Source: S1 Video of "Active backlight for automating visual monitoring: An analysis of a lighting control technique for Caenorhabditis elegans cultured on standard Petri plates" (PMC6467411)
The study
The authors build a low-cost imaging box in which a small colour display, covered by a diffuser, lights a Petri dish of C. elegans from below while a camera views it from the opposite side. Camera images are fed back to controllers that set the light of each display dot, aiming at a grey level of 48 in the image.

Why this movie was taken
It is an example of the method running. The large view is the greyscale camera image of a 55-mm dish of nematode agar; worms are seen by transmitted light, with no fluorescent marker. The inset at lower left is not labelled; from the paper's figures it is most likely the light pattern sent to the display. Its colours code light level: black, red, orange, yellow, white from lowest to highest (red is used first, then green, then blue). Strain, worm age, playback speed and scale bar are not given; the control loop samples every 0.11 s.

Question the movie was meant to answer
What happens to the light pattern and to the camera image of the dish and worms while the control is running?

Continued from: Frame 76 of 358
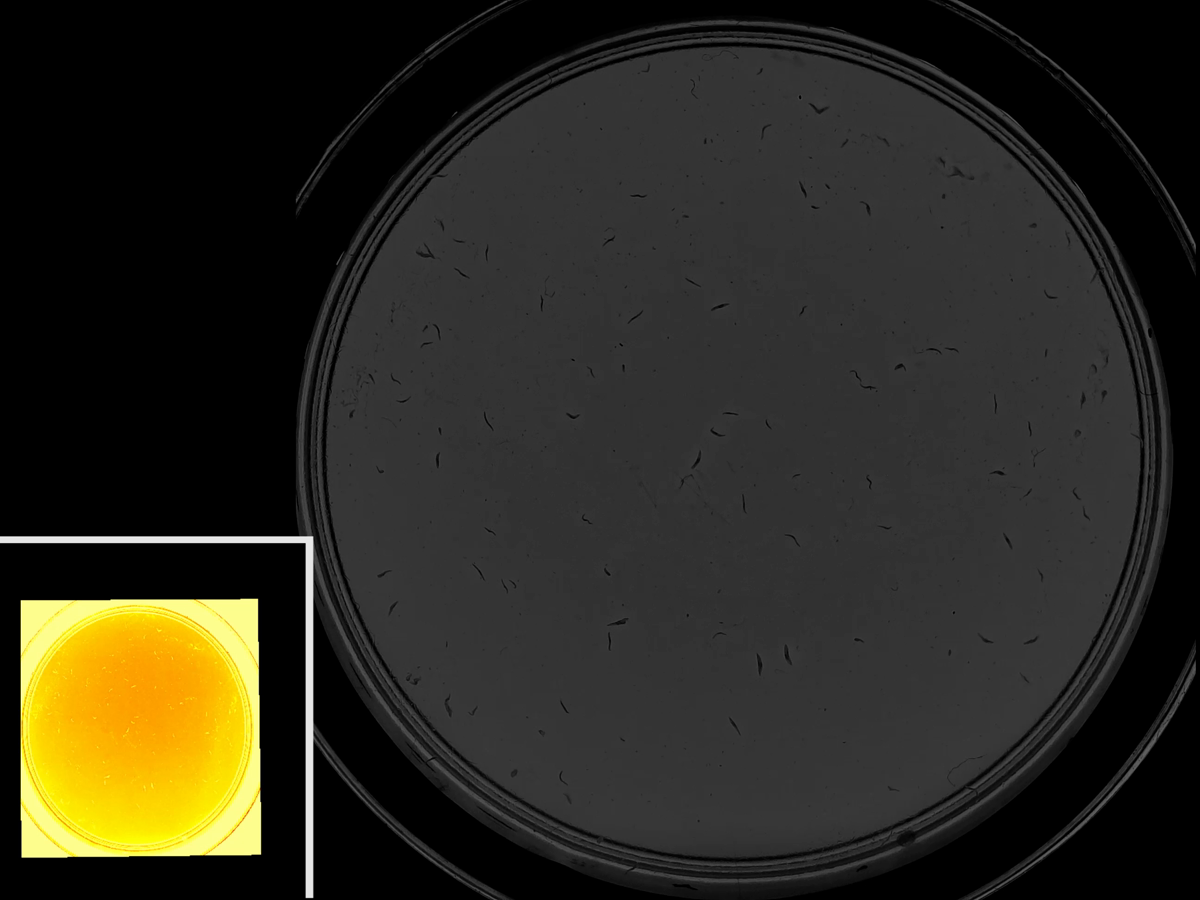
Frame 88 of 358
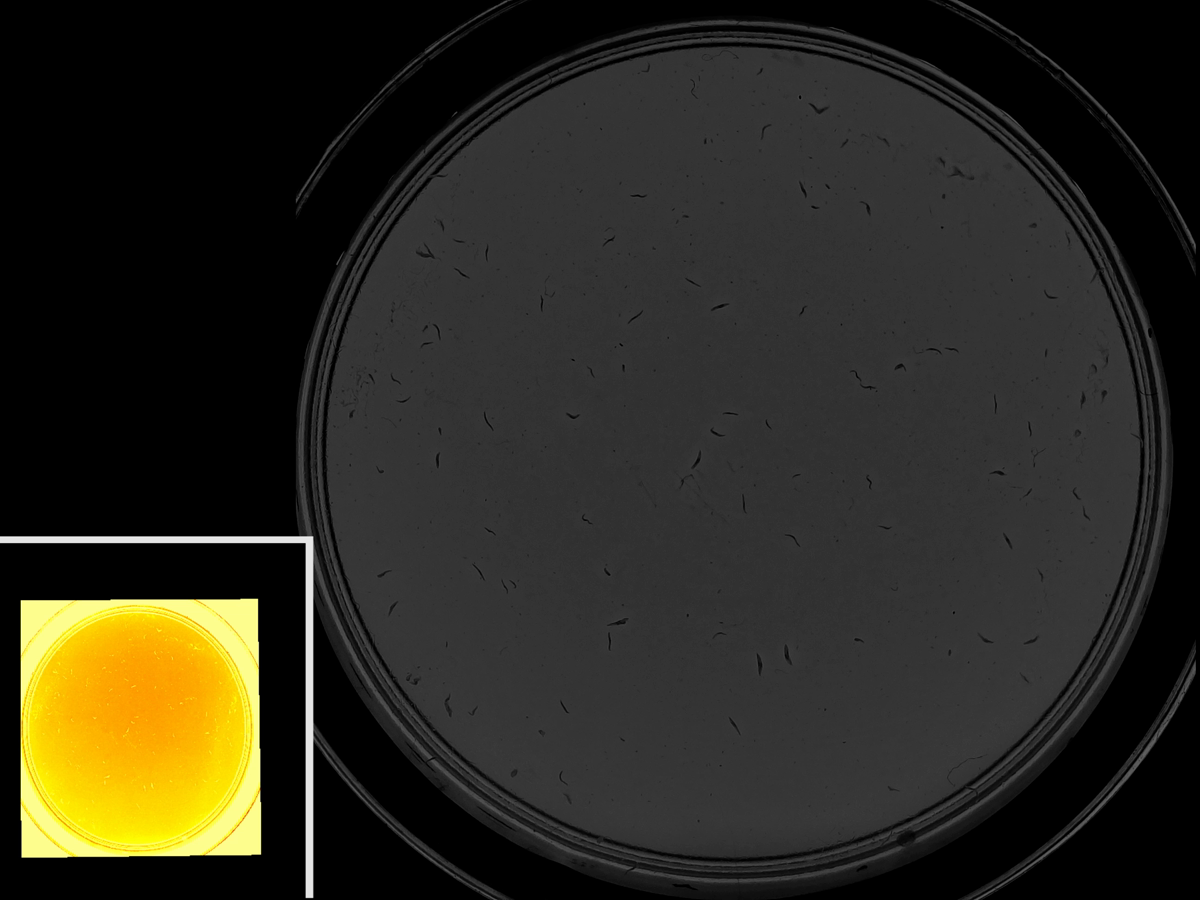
The worms and their lighting both hold unchanged here. The touching animals, the central group and the side-by-side pair keep the same places and bends, and the fine grooves beside the central worms stay fixed. The image and the light pattern are the same throughout, so this is probably another held exposure and cannot test whether the worms respond to the step at frame 76.

For the same reason the bright edge tells us nothing new about its cause. The command under it has already been lowered, but no later image has been shown in which that cut could take effect.

Steps have been arriving at regular intervals of about 15 frames. If each is one 0.11-s cycle, less than a second has passed since the start, and even healthy crawling adults would look nearly still. The worms' stillness therefore remains weak evidence for quiescence.

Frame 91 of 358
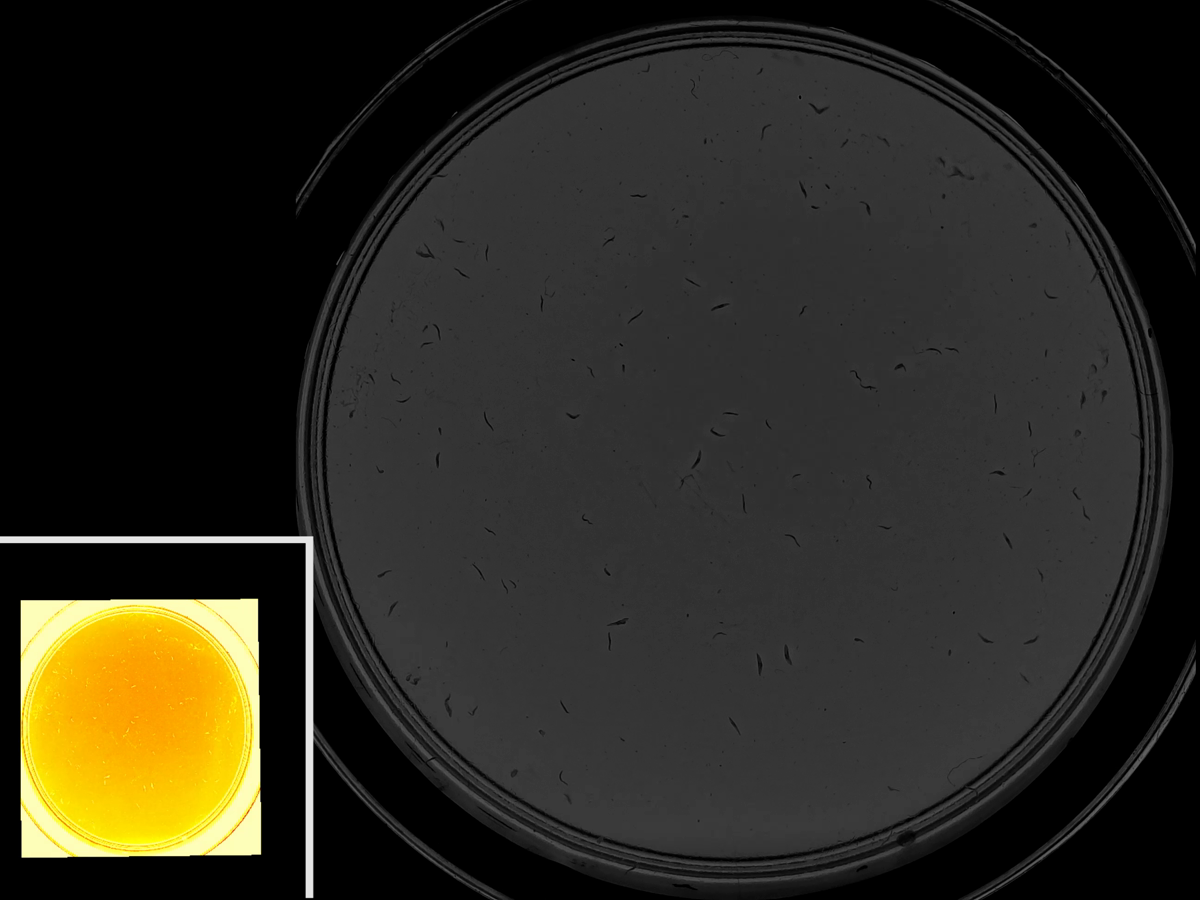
The worms at the edge and in the centre are lit more unequally after this correction. Agar around the middle group darkens slightly, while agar toward the near rim brightens a little more, so its excess over the centre grows to nearly a fifth.

The controller is not asking for that edge light. The command beneath the near-rim agar is cut again, more than at frame 76, and the centre is trimmed only slightly. The image therefore seems still to be showing earlier, higher commands, as expected of an overshoot caused by delay. The pattern beyond the rim keeps paling because the camera receives almost nothing there and the error cannot be closed. Some of that light may spill inward, but it is not needed to explain the bright edge.

The touching worms, the central group and the side-by-side pair keep their places and bends across the step. Their bodies stay dark within a faint bright fringe, and one step cannot test for a slow response to blue light.

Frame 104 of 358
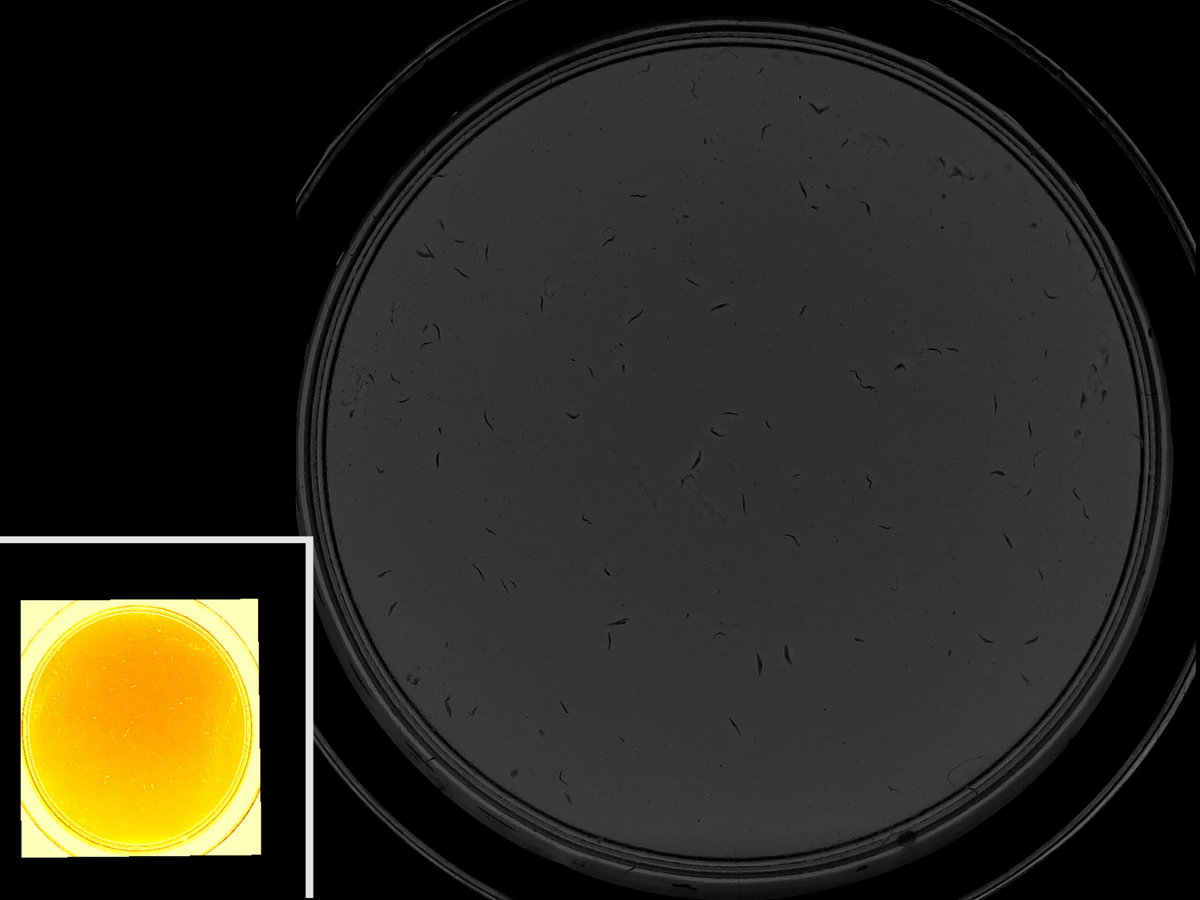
The worms and the light pattern both hold unchanged over this interval. The touching animals, the central group and the side-by-side pair keep the same places and bends, but this is probably another held exposure and so no test of a delayed escape from the bluer light beyond the rim.

The darker agar around the middle worms and the brighter edge also persist, with the near rim nearly a fifth brighter than the centre. The dimming of the centre at frame 91 was therefore a real lighting change rather than compression. Persistence of the edge excess within a pause does not tell spill from overshoot; only the next correction can.

Across this dish, an adult crawling at 0.1–0.3 mm/s would shift by only a few image pixels per second. If the lighting steps so far are single 0.11-s cycles, little movement is expected from any animal. If much more time has passed, the population must be largely quiescent or immobilised. These frames cannot decide between the two.

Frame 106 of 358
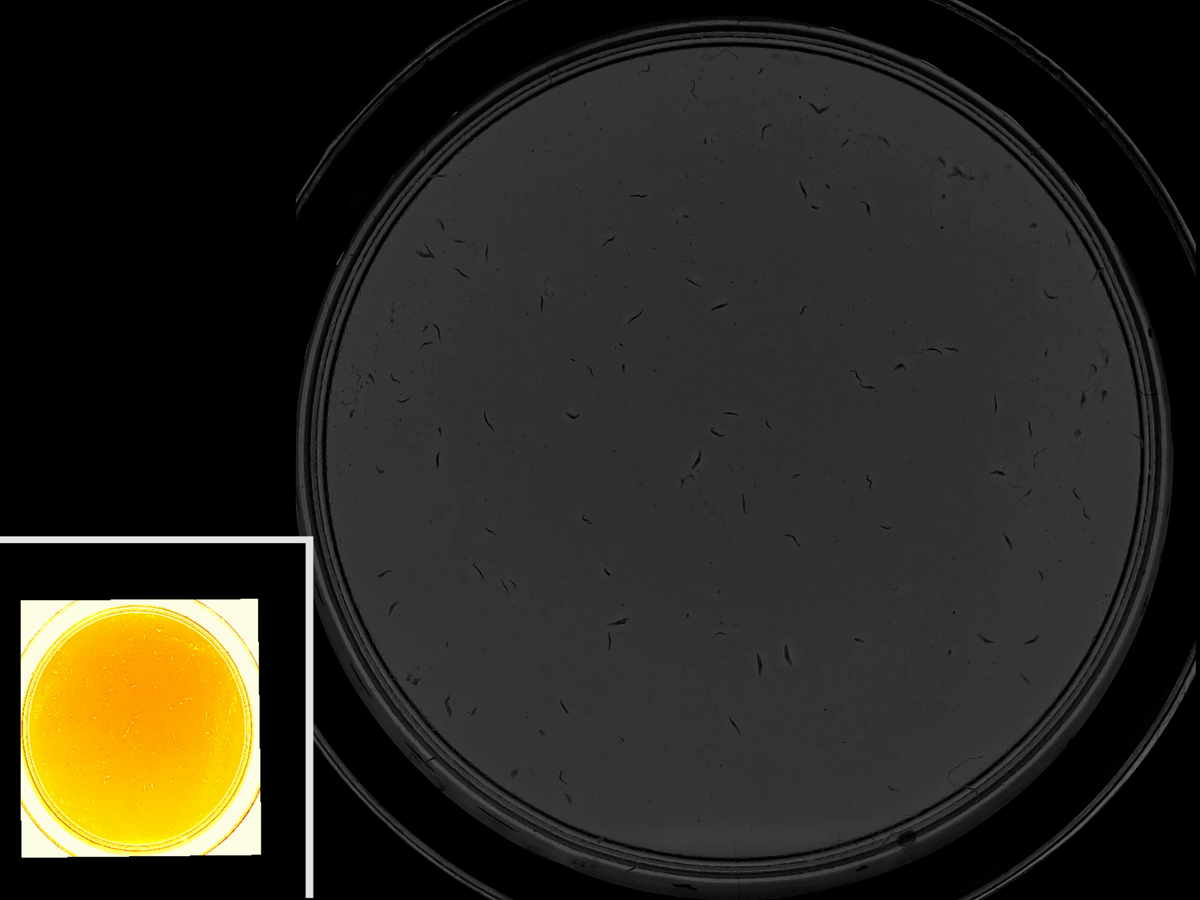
The worms now sit under dimmer, more even light: agar toward the near edge loses roughly a third of its excess over the centre, and the area around the middle animals darkens a little. The pattern beyond the rim meanwhile pales almost to white, near the display's maximum, because almost no light returns from there. If spill from outside caused the bright edge, the edge should have brightened again. The falling edge instead fits an overshoot that is being corrected: the command beneath it has been lowered at each of the last few steps, and the image is now following.

The steps recur at 15-frame spacing, as if each update is displayed and then held. That supports, without proving, one control cycle per step. In that case well under a second has passed since frame 16, and the unchanged places and bends of the central group and side-by-side pair say little about quiescence or light avoidance. Their bodies remain dark against the dimmer agar, so their shadows are still not cancelled.

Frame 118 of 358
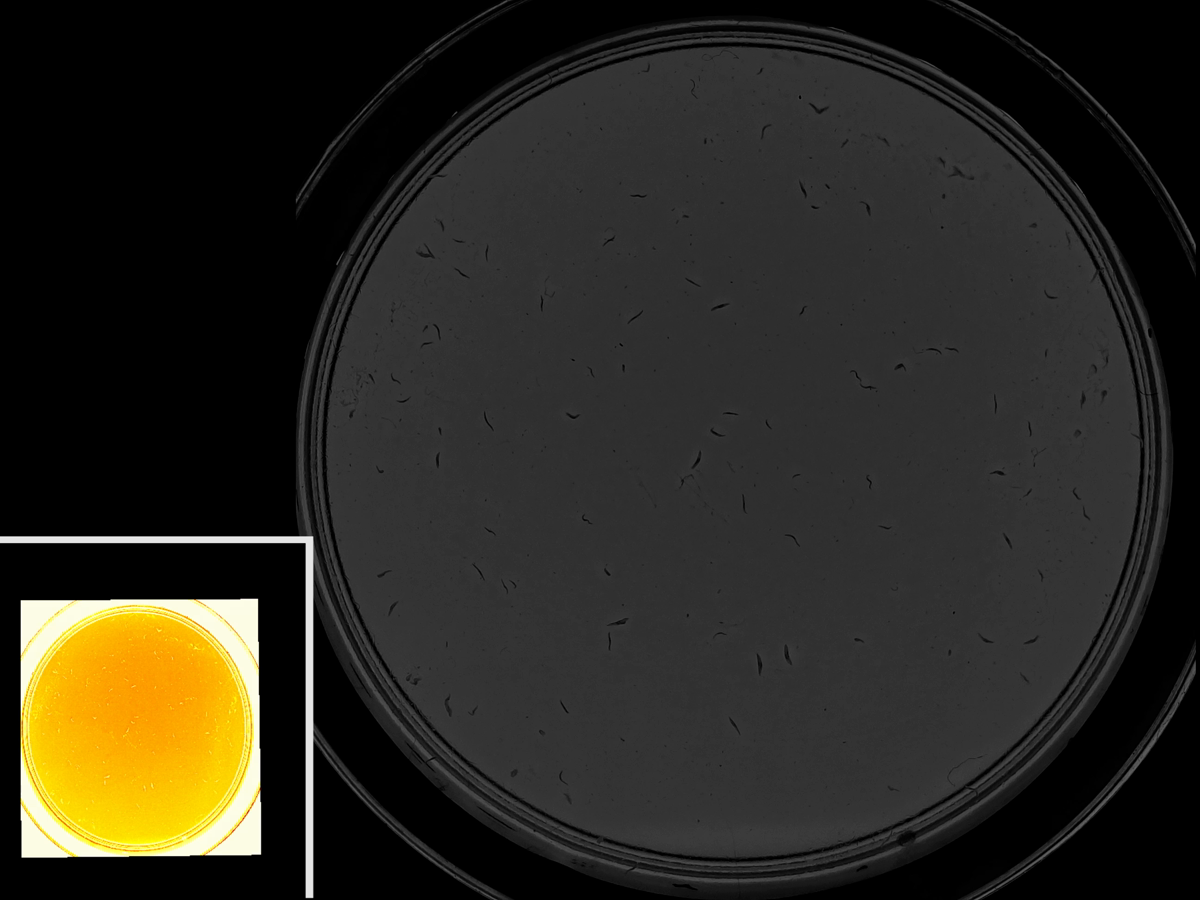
The worms and their lighting show no real change over this interval. The touching animals, the central group and the side-by-side pair keep the same places and bends, and the near-maximal pattern beyond the rim holds. The grooves beside the central worms are clearer again, but that is probably compression settling, not new tracks.

This pause fits the 15-frame hold after each update. If a hold simply repeats one camera image, stillness within it says nothing about the worms, and only comparisons across lighting steps can show movement. Those have shown none so far, as could be expected of crawling adults over so few steps if each is one 0.11-s cycle.

The agar stays at the dimmer, more even level reached at frame 106, and the edge does not brighten again. That is compatible with a corrected overshoot, but a pause cannot test it; the next update can.

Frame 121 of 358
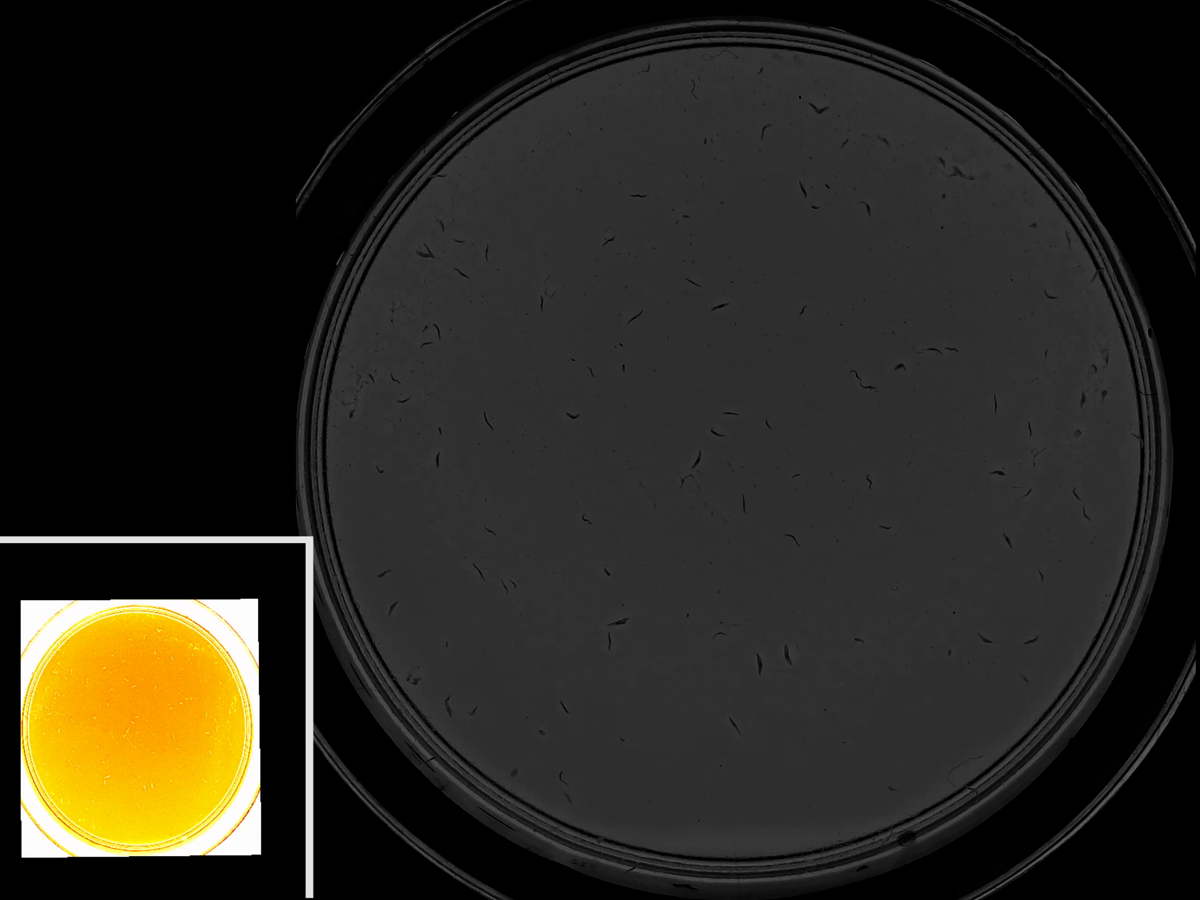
The worms receive another cut in light: the agar dims across the dish, by about a tenth toward the near edge and only slightly in the centre, so most of the agar is now close to even. A narrow strip right against the near wall stays brighter. Beyond the rim the pattern is now essentially white, so the display is probably at its limit there and can add little more light. The agar darkened while the outside grew brighter, so the edge excess is better explained by a corrected overshoot than by light spill.

The command under the agar barely changes in this step, although the edge loses so much light. The dimming is therefore probably the delayed result of cuts made in earlier steps. This update comes 15 frames after the last, as did those at 91 and 106, strengthening the idea of a regular control cycle.

Across this step, the touching animals, the central group and the side-by-side pair keep their places and bends. If it is one 0.11-s cycle, crawling adults would look just as still, so this shows neither quiescence nor indifference to blue light. Their bodies remain darker than the agar.

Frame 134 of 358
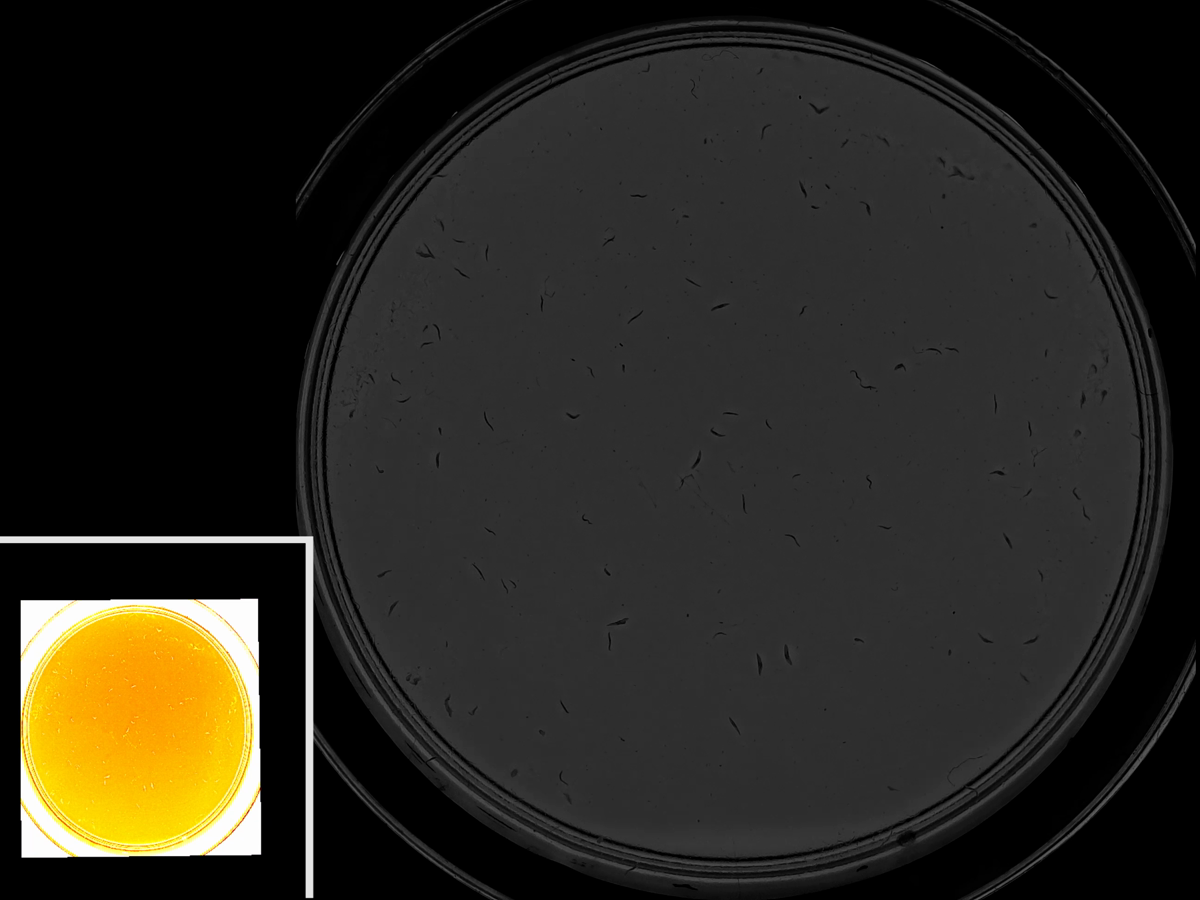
The worms and their lighting do not visibly change here. The touching animals, the central group and the side-by-side pair keep the same places and bends, the agar stays at the trimmed, fairly even level reached at frame 121, and the pattern holds. This is probably another pause between updates, so if one camera image is being repeated, it says nothing new about quiescence or light avoidance.

The held pattern does show how locally the feedback acts. Beyond the rim it is at its limit, except along thin arcs matching the plastic edges that send some light to the camera, where the drive stays lower. Within the dish, small brighter flecks persist, probably under worms or disturbed agar. The command therefore seems to carry near worm-scale detail, yet the animals remain dark. That fits diffuser blur or imperfect alignment washing out the correction before it reaches each body.

